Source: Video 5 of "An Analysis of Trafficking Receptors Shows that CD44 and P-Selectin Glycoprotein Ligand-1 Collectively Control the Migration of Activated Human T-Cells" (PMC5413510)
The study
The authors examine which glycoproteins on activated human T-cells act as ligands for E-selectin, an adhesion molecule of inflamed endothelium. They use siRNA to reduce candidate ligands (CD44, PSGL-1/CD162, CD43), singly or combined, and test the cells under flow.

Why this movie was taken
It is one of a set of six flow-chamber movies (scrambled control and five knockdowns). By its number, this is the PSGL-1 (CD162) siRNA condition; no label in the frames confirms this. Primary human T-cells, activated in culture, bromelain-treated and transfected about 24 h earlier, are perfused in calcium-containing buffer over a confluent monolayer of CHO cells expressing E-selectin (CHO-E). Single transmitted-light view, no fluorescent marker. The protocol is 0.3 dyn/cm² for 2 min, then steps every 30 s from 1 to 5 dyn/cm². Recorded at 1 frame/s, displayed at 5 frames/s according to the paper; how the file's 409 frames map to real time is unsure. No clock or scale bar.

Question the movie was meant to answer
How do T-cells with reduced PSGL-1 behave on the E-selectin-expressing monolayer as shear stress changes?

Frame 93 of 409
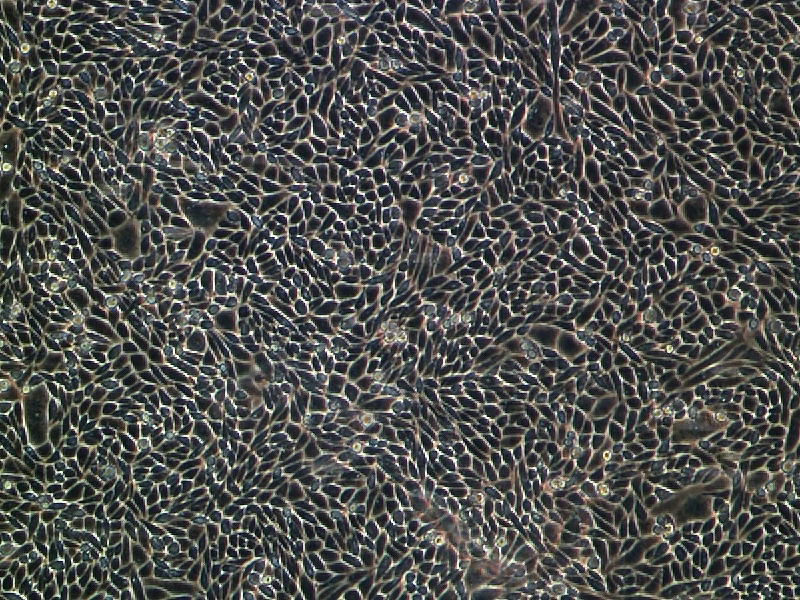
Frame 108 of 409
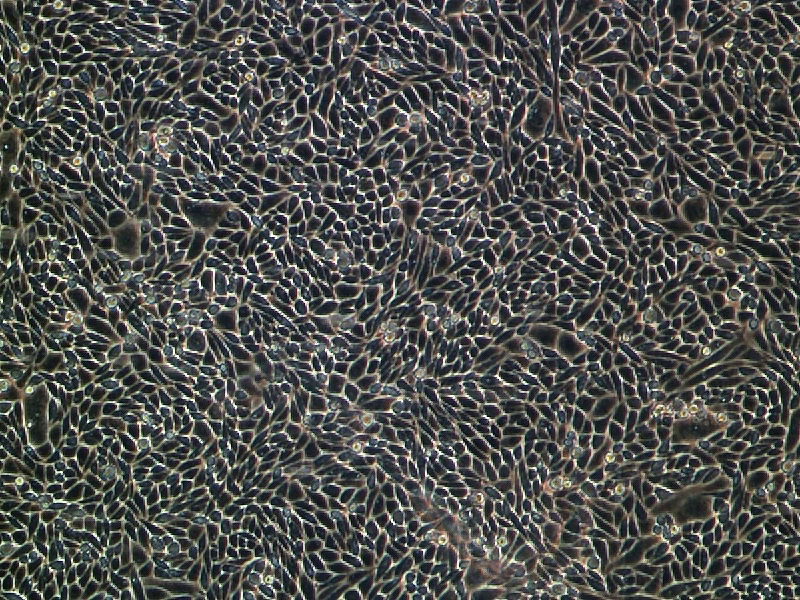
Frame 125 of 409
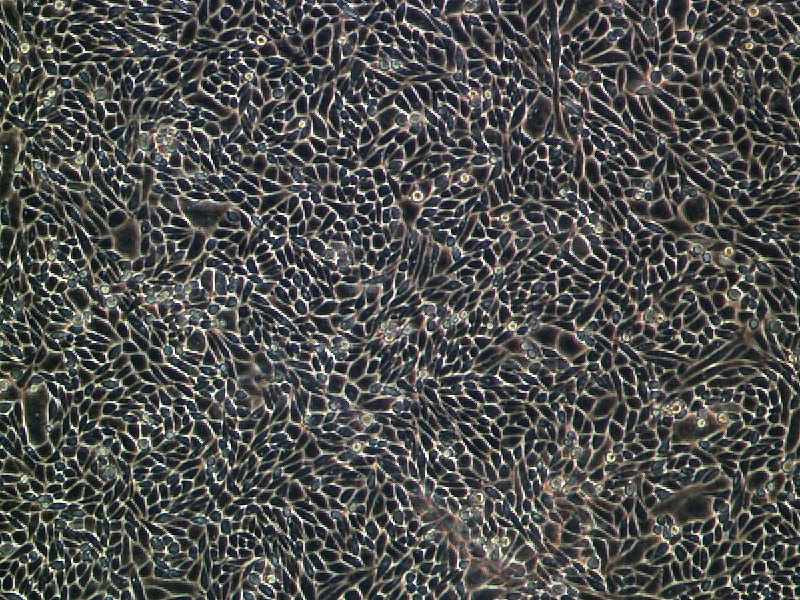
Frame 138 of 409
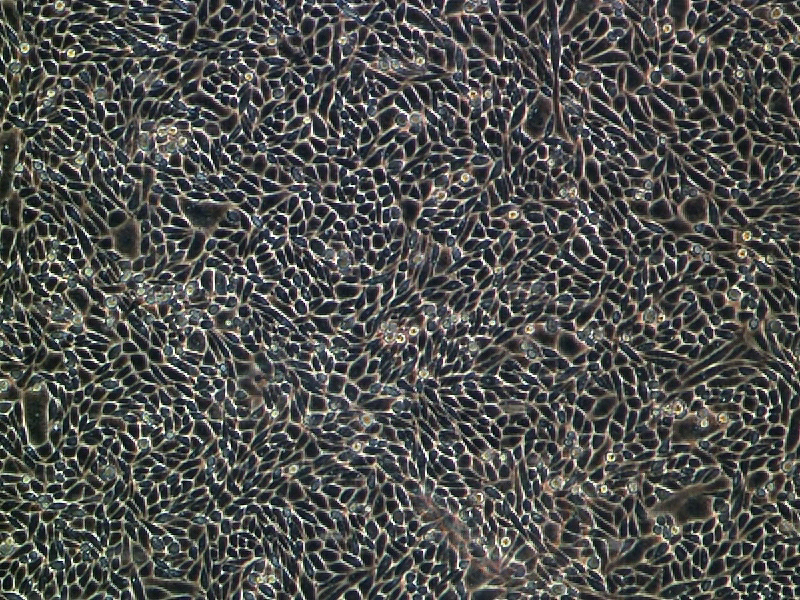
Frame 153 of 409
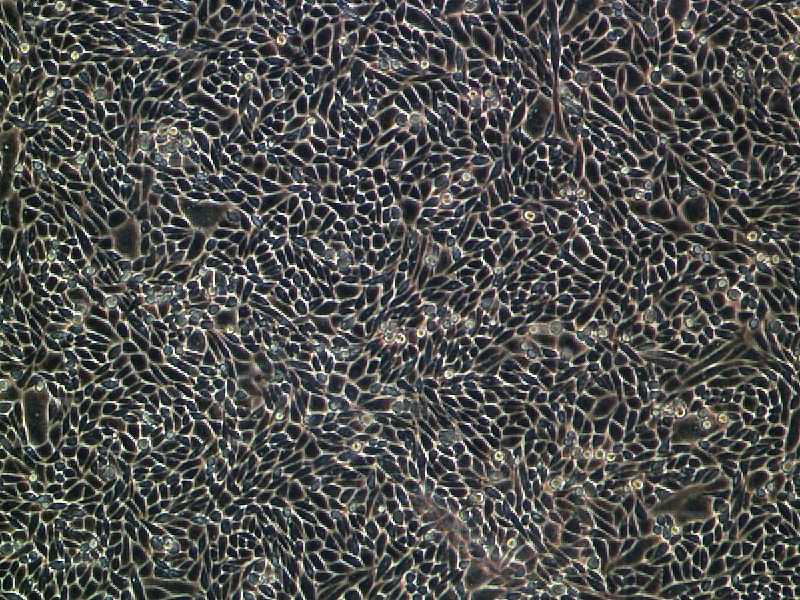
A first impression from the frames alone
A T-cell rolls in, brakes to near-arrest at constant low flow, and its site stays occupied by an almost immobile cell through every shear step. In the sampled close-ups a bright T-cell advances about one diameter between frames 82 and 105, each stretch shorter than the last, then sits at nearly the same place. A bright cell is at that spot in nearly every later sampled frame, and it shifts only about one further diameter, mostly after about frame 270. If it is one cell, it resisted what are probably all the steps to 5 dyn/cm² while others moved several to a dozen diameters. E-selectin alone usually gives rolling, so near-arrest with only E-selectin supplied on purpose is unexpected. Possible causes (inference): very dense ligand on that T-cell, a local E-selectin hot spot, mechanical trapping between CHO-E cells, or integrin activation (ligated CD44 is reported to activate VLA-4) using matrix or hamster ligands on the CHO surface. It matters because a few arrested cells would bias a count of cells resisting shear that is read as selectin strength. Identity across sampled frames is not proven.

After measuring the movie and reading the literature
One T-cell parks and outlasts rising flow
A single immune cell rolled onto an E-selectin-bearing cell layer, braked almost to a stop in about 25 seconds under gentle flow, and then crept only about one cell width while the flow was raised step by step; similar parked cells occur in some of the sister movies, and why they stay put is untested.

The tests that would settle the cause do not exist in this set: no CHO without E-selectin, no EDTA wash, no integrin blockade. What follows is therefore firm about behaviour and open about mechanism.

Does one T-cell park, or do several take turns? It is one. A full-rate kymograph shows an unbroken band from ~77 to the end, frame-by-frame views show neighbours coming and going, and a tracker checked by eye found no step above 0.63 px after frame 110.

The movie carries its own flow clock: cells move from ~61, and surges recur about every 30 frames from ~182 in this and three sister movies. One frame is about one second, so the arrest fell within the two minutes at 0.3 dyn/cm2. The cell rolled 12 px in 25 s, then 1.2 px in 76 s. It crept at 0.011, 0.029, 0.049 and 0.117 px/s in successive intervals, then slowed to 0.046 and below, about one diameter in all. Seven intervals are visible, not five, so the late shear is uncertain.

Creep rising with load fits very slow rolling or a soft seat. A neighbour that paused for about a minute left at the 272 step, and 9 of 12 stall releases fell near steps against 3.2 expected, although that test was post hoc. Against this, creep fell later, and another cell passed nearby without pausing. Strengthening through integrins would explain the slowing, but its expected sign, loss of phase halo, was found in only 6 of 14 parked cells, and the subject partly re-brightened.

Parked cells are ordinary here: a strict, incomplete list gives 6 in this movie, 3 in control, 1 CD44, 3 double, 1 triple, 0 CD43, so they are not a signature of PSGL-1 loss. Late in the movie, 7 of 9 tracked objects absent before flow were nearly still, against 7 of 17 in control. With one movie per condition this cannot be read as a knockdown effect, but it makes the first reader's caution about 'rolling' counts fair.

Figure 4C plots rolling cells without a stated rule for stationary ones; the blot assay excludes movement below about 10 um. No supplement shows the T-cell assay. The nearest opened result is neutrophil arrest on P-selectin without chemokine. New is only this T-cell's track on CHO-E. The observation is real; the explanation is probably ordinary.

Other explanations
1. Integrin strengthening or spreading after E-selectin/CD44 ligation (~25%), untested. For: creep slows after 302; the subject's halo dims. Against: dimming is not general, 6 of 14 eye-listed parked cells dimmed >15%, 8 did not (some tracks end with weak ring match, so this is rough); the subject partly re-brightens; no spreading or crawling seen; no chemokine or human integrin ligand supplied on purpose.
2. Purely mechanical trapping (~15%), untested. For: a neighbour alternates grey and bright, suggesting height differences. Against: smooth deceleration over ~25 frames.
3. Unusually ligand-rich or unsilenced T-cell (~5%): cannot be tested without a label.
4. Successive cells at the site: rejected.
5. Debris or a CHO cell: rejected, site empty before ~77 and the object rolls in.

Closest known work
Nearest opened: PMC5291781 (passages), human neutrophils firmly adhered on immobilised P-selectin under flow without chemokine. Same: arrest with only a selectin supplied. Differs: cell, selectin, coated surface. Left as new: only one tracked T-cell on CHO-E with its creep per flow step.
PMC5413510 (opened): same experiment, rolling counts only.
PMC4879723 (passages): soluble E-selectin raises shear-resistant adhesion of HL-60 (CD44-dependent) and PBMC; different format and substrate.
PMC6770432 (one passage): standard scheme, selectins trigger slow rolling and chemokines arrest.
PMC10651737 (passages): T-cell arrest and transmigration on HUVEC.
Yago 2010 (E-selectin, PSGL-1, CD44, LFA-1 slow rolling): seen only as a reference. PMC13299323, PMC3392659, PMC9692129: abstracts only.

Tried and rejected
Background-difference tracker jumped to neighbours. Adaptive patch tracker locked on static CHO texture. Background-difference population tracking swamped by monolayer change. Loose ring holds include debris and CHO cells present before flow. In the strict list (356,446) lies on a pre-existing object, (159,558) may be successive cells beside a large round cell, and (587,199) starts late. My earlier idea that parked cells generally lose phase brightness is withdrawn (6 of 14). Elastic recoil at flow stop withdrawn (0.08 px). No between-condition statistics are claimed.

